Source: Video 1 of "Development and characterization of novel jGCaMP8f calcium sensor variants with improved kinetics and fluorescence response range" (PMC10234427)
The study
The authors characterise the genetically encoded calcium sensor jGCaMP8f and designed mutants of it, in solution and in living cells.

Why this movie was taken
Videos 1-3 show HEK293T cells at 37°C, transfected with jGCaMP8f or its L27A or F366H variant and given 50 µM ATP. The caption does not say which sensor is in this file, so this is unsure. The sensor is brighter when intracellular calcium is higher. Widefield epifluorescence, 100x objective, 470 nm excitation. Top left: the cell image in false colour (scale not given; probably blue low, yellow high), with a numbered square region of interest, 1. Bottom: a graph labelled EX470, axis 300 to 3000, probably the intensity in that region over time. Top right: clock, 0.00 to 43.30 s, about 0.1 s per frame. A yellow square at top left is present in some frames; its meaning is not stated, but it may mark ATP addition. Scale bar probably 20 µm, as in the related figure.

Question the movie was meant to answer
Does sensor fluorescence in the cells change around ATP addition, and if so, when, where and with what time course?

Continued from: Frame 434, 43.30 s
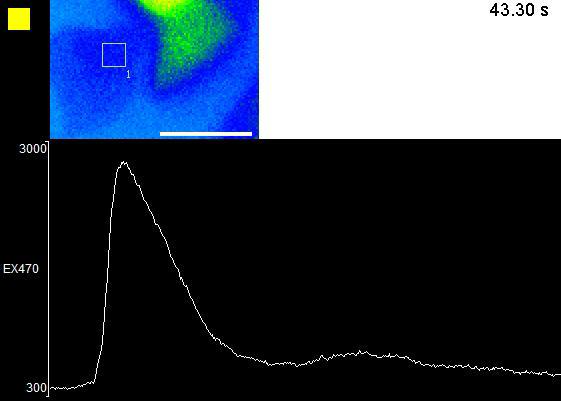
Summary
These HEK293T cells carry a jGCaMP8f-type sensor that brightens when calcium binds. In other work, ATP activates P2Y receptors, and IP3 then releases calcium from the endoplasmic reticulum before pumps clear it. This movie shows only the resulting sensor signal. The cells start at rest. The measured cell creeps up from about 2.1 s, shortly before the marker at 2.60 s, climbs steeply from about 3.8 s and peaks at 6.0-6.5 s. Its rise is not simultaneous: the far corner reaches half of its rise about 0.5 s after the centre, like a fast wave of regenerative release. Its signal half-recovers by about 11 s, bends into a tail near 14 s and reaches a trough around 18-21 s. A small hump crests near 26 s, then the signal drifts down to about 6% of its peak rise at 43.30 s, an offset that the surroundings share. One neighbour responds earlier and more strongly, with a second rise cresting near 40 s. A cell at the lower edge peaks slightly later than the measured cell, near 6.8 s.

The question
Yes, sensor fluorescence changes around the marker, but the movie answers the question only partly. The 0.00 s and 5.10 s frames show low signal becoming a strong rise in the measured cell, its neighbour and the lower-edge cell, at different times. The 11.00, 21.10 and 43.30 s frames show recovery and the low tail, and the 26.60 s frame the late hump. The measured time course is clear: sharp onset about 1.2 s after the marker, peak near 6.3 s, and near-complete recovery once the haze over the surroundings is allowed for. In the two companion movies the baseline is flat for more than 6 s and the rise follows the marker within about half a second, which supports the marker as ATP addition. That ATP caused the rise is still unproven, because the marker is unexplained and no vehicle control is shown. The sensor's identity is also unknown, and intensity does not give calcium concentration.

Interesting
1. The neighbour's lobe keeps about half of its first rise at 43.30 s, while the measured cell is back near rest. Greater sensor amount alone cannot explain this; sustained entry or slower clearance could. The difference is clear, the cause unsure. Removing external calcium, blocking Orai or washing out ATP would test entry and continued signalling.

2. Second rises crest about 14 s apart in the two cells, near 26 and 40 s. They could mean independent store refilling and re-release, or store-operated entry. One companion movie shows a similar late hump about 19 s after its peak and the other does not. I am confident of both rises, but one extra rise is not oscillation. Longer recordings with IP3 receptor or Orai blockers would help.

3. The rise crosses the measured cell from the side near the neighbour to the far corner at about 30 µm/s, if the scale bar is 20 µm. This is in the range known for calcium waves in other cells (PMC4300085), but staggered ATP arrival could look similar. The main decline is nearly straight before a tail that is largely haze. Pumps near capacity, fading release or the sensor's cooperative binding could shape it. A calibrated ratiometric dye, confocal line scans and uncaging of IP3 could separate these.

